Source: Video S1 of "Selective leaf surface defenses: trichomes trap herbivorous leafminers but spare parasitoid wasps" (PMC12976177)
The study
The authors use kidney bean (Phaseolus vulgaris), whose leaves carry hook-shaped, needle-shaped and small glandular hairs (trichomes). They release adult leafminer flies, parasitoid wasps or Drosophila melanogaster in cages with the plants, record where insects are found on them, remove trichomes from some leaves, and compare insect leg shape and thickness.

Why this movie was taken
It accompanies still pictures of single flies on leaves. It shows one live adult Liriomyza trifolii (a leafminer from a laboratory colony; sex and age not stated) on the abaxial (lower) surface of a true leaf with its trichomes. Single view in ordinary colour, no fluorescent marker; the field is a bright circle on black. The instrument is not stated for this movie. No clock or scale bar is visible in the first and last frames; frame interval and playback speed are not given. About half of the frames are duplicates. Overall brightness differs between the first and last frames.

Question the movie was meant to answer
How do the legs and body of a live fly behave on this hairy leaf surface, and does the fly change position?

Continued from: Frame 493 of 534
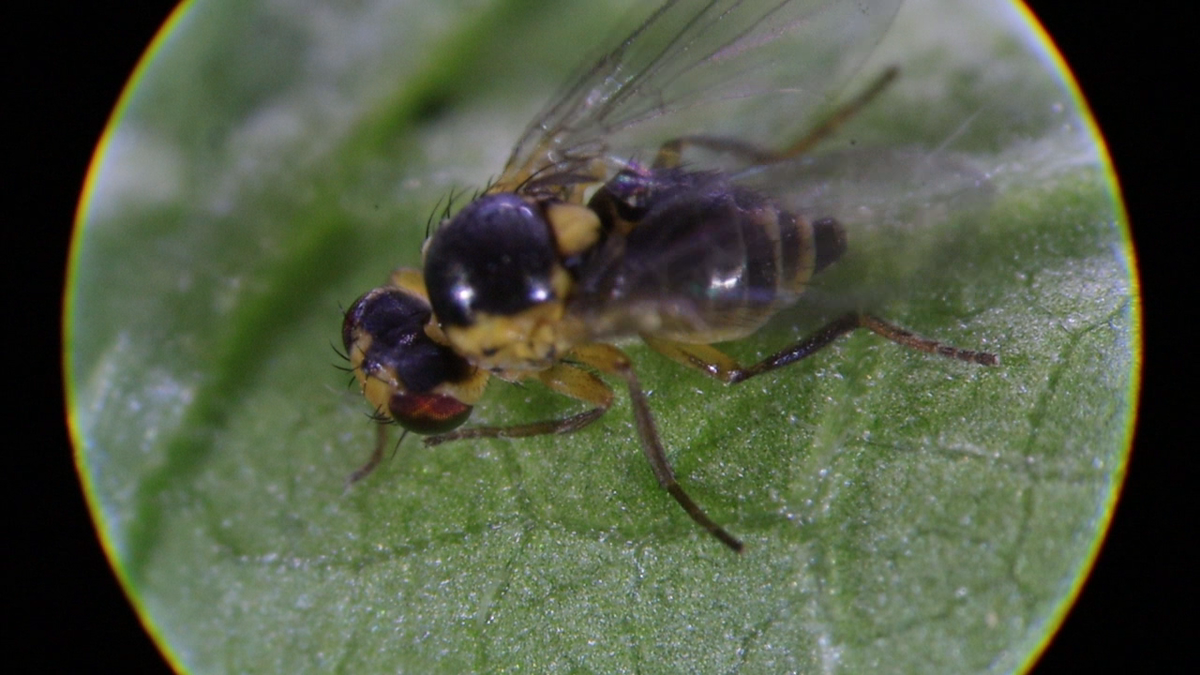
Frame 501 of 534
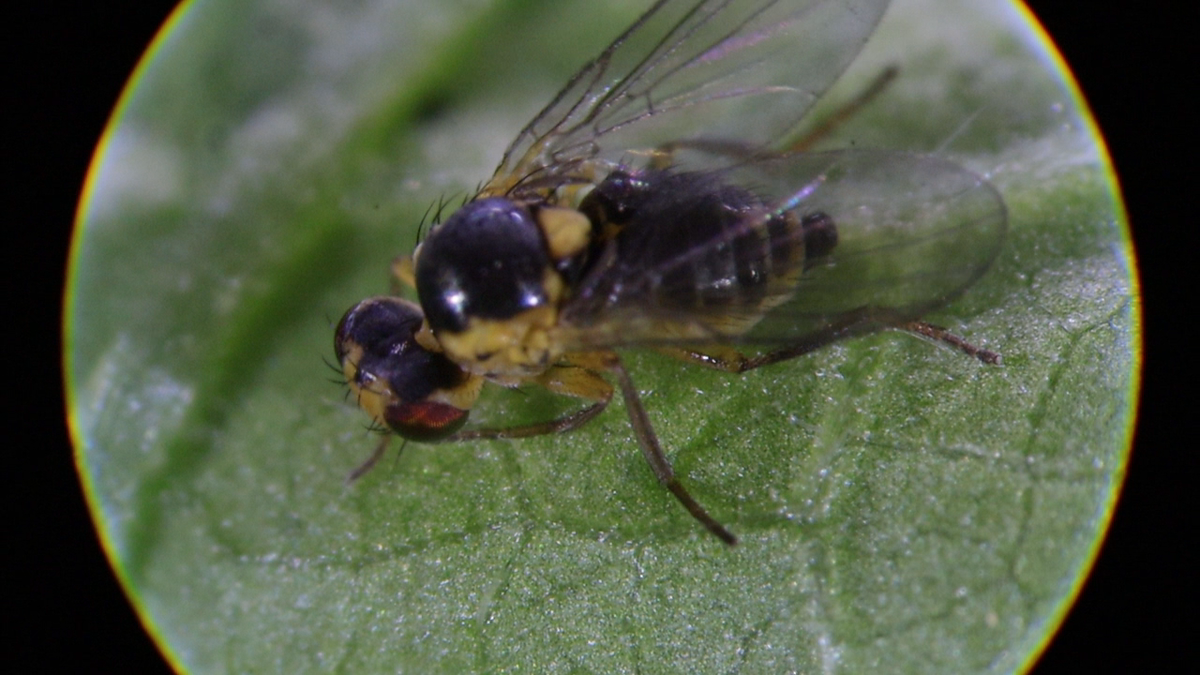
The fly keeps driving forward in brief wing pulses, then stops her wings, still without taking a step. The near wing goes from smeared to sharp, blurs again and ends crisp with its whole margin visible, and the far wing also sharpens, so this is stop-start stroking rather than sustained flight. Flight muscles in the thorax are probably being switched on only briefly. The near wing comes to rest lower, across the abdomen and the near hind leg.

Head, thorax and abdomen slip a little farther forward and toward the leaf, and the far foreleg's knee shows more clearly behind the head. Both forefeet and the near hind foot keep their places, while the near midfoot shifts slightly toward the body. The hind leg probably helps push against its foothold, although the wing now covers its ankle. The far leg stays arched.

Wing effort again ends with the same feet planted and the hooked hair still across the near foretarsus. This fits a thwarted escape, but small strokes could also serve balance, and how much of the load that hair carries cannot be seen.

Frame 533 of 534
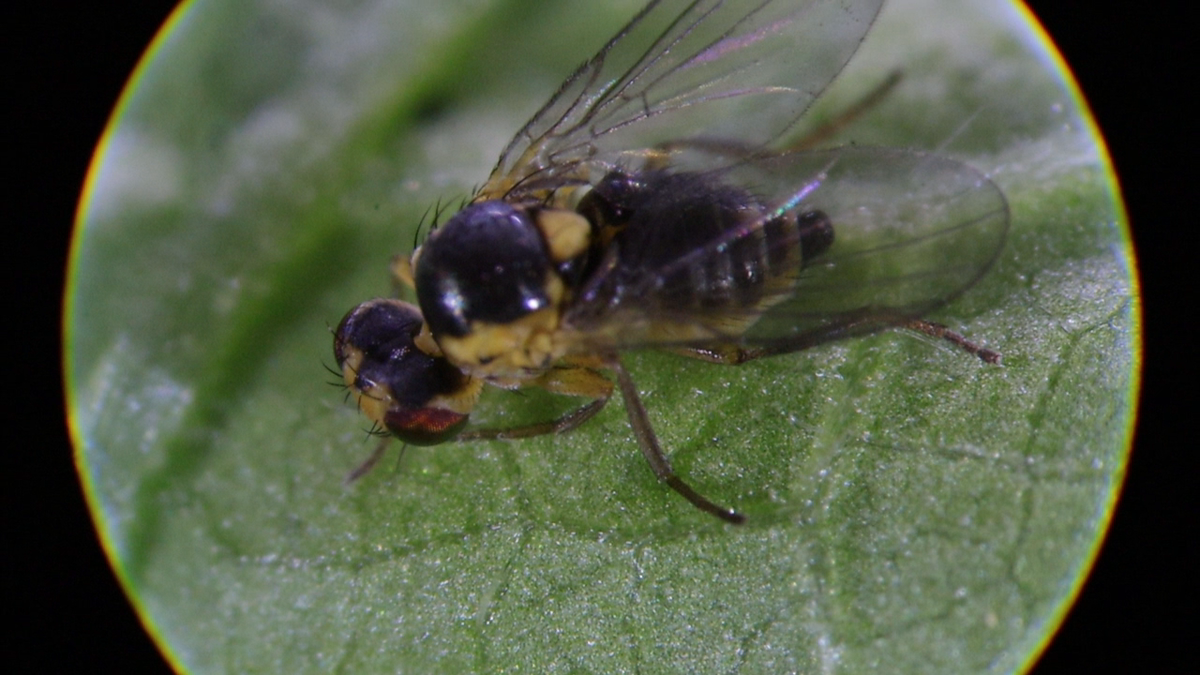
The fly ends as she has behaved throughout, working one free leg and her wings around fixed feet. Early on, her near midleg's tarsus flexes quickly at the tibia, carrying its tip toward the body, and holds that bend while the wings stay quiet. The head then dips and the far foreleg's knee rises behind it. The wings next blur in several brief strokes separated by sharp frames; the midleg tarsus straightens with the first of them and the knee drops, and she finishes with crisp wings and the leg gently bent. Tarsal muscles, shifting load or both could drive this cycle.

The trunk gains no lasting ground, and both forefeet and the near hind foot keep their places. Across the movie, then, she rocks, pulls and strokes her wings but never walks off: the trunk travels back and forth over about six percent of her body length, while the hooked hair on the near foretarsus and the joint beneath it hardly move. That makes restraint more likely than simple rest, with a leaf hair in place to cause it at the near foreleg. At the near hind foot the cause is unseen, and her own grip remains possible there.

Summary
The fly's muscles work her jointed legs and wings against whatever holds her feet to the hairy lower epidermis: claws, adhesive pads, hooked hairs or a mixture. At the near foreleg a hair is visible: a pale hook curls over the joint between the first and second tarsal segments from the first frame to the last. After one leg kicks back behind the far wing (frames 7–13), she rests until about frame 173. By frame 177 the near hind leg is drawn straight. Her trunk then shifts backward (177–181) and forward with brief wing strokes (181–189) while most feet stay planted. The near midfoot shifts (189–197), and that leg and the far one move repeatedly in further bouts (to 289). The hind leg is pulled taut again, slackens, and a second long rest follows (to about 475). A last series of pulling, slackening, forward pushing and wing strokes runs from there to 533. The near hind foot and both forefeet end essentially where they began; the far forefoot slides slightly inward for a time and back. The trunk gains no lasting ground.

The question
The movie answers this partly. It clearly shows that the fly rocks, flexes some legs and strokes her wings but does not walk or fly away: measured against the leaf, the trunk moves fore and aft over only about six percent of her body length. Mobility differs between legs. The near midfoot relocates by about a tenth of a body length (189–197), and the leg behind the far wing swings freely, while the near hind foot keeps its foothold as its leg stretches and folds (109–189, 237–357, 425–493). The near foretarsus stays under its hooked hair, which keeps its place on the leaf while the trunk moves back and forth. This makes restraint more likely than simple rest, and in earlier work hooked bean hairs impaled legs of this same fly at the membranes between segments (PMC5705610). The movie does not show whether the hook pierces the joint or how much load it carries, no hair is seen on the hind foot, and there is no hairless leaf for comparison.

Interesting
1. A hooked hair lies over the near foretarsal joint throughout (1–533), and that tarsus never leaves it, even when the trunk is pushed back (177–181, 476–487) or driven forward (181–197, 487–501). It could be the main tether. Confidence that the hair is there is high, that it restrains the leg moderate. Electron microscopy of that joint in place, or cutting that one hair during filming, would test it.

2. The near hind tarsus straightens into line three times around a nearly fixed tip (by 177, 289 and 481). It could be pulling against an anchor. Confidence is moderate. Close-up side-view filming, then electron microscopy of the foot in place, could separate hooks from claws and pads; force measurements could show whether the load exceeds normal grip.

3. Wing blur sometimes accompanies straightening of the near midleg's tarsus (197–223, 237–250 and late in 501–533). In *Drosophila*, leg extension and wing depression together make the takeoff jump (PMC10263144), so this could be an aborted takeoff, perhaps with foot contact suppressing sustained flight. Confidence is low, since balance adjustment looks similar and a later straightening (275–278) comes without clear strokes. High-speed filming, with feet held or freed, would test it.

4. Effort comes in short bouts separated by long rests (27–173, 320–475), whereas newly trapped flies of this species are described as struggling violently (PMC5705610). This could reflect fatigue or intermittent escape attempts, or ordinary standing. Confidence in the pattern is good, in its cause low. Longer recordings with known timing, comparing bout rates on hairy and shaved leaves, would help.

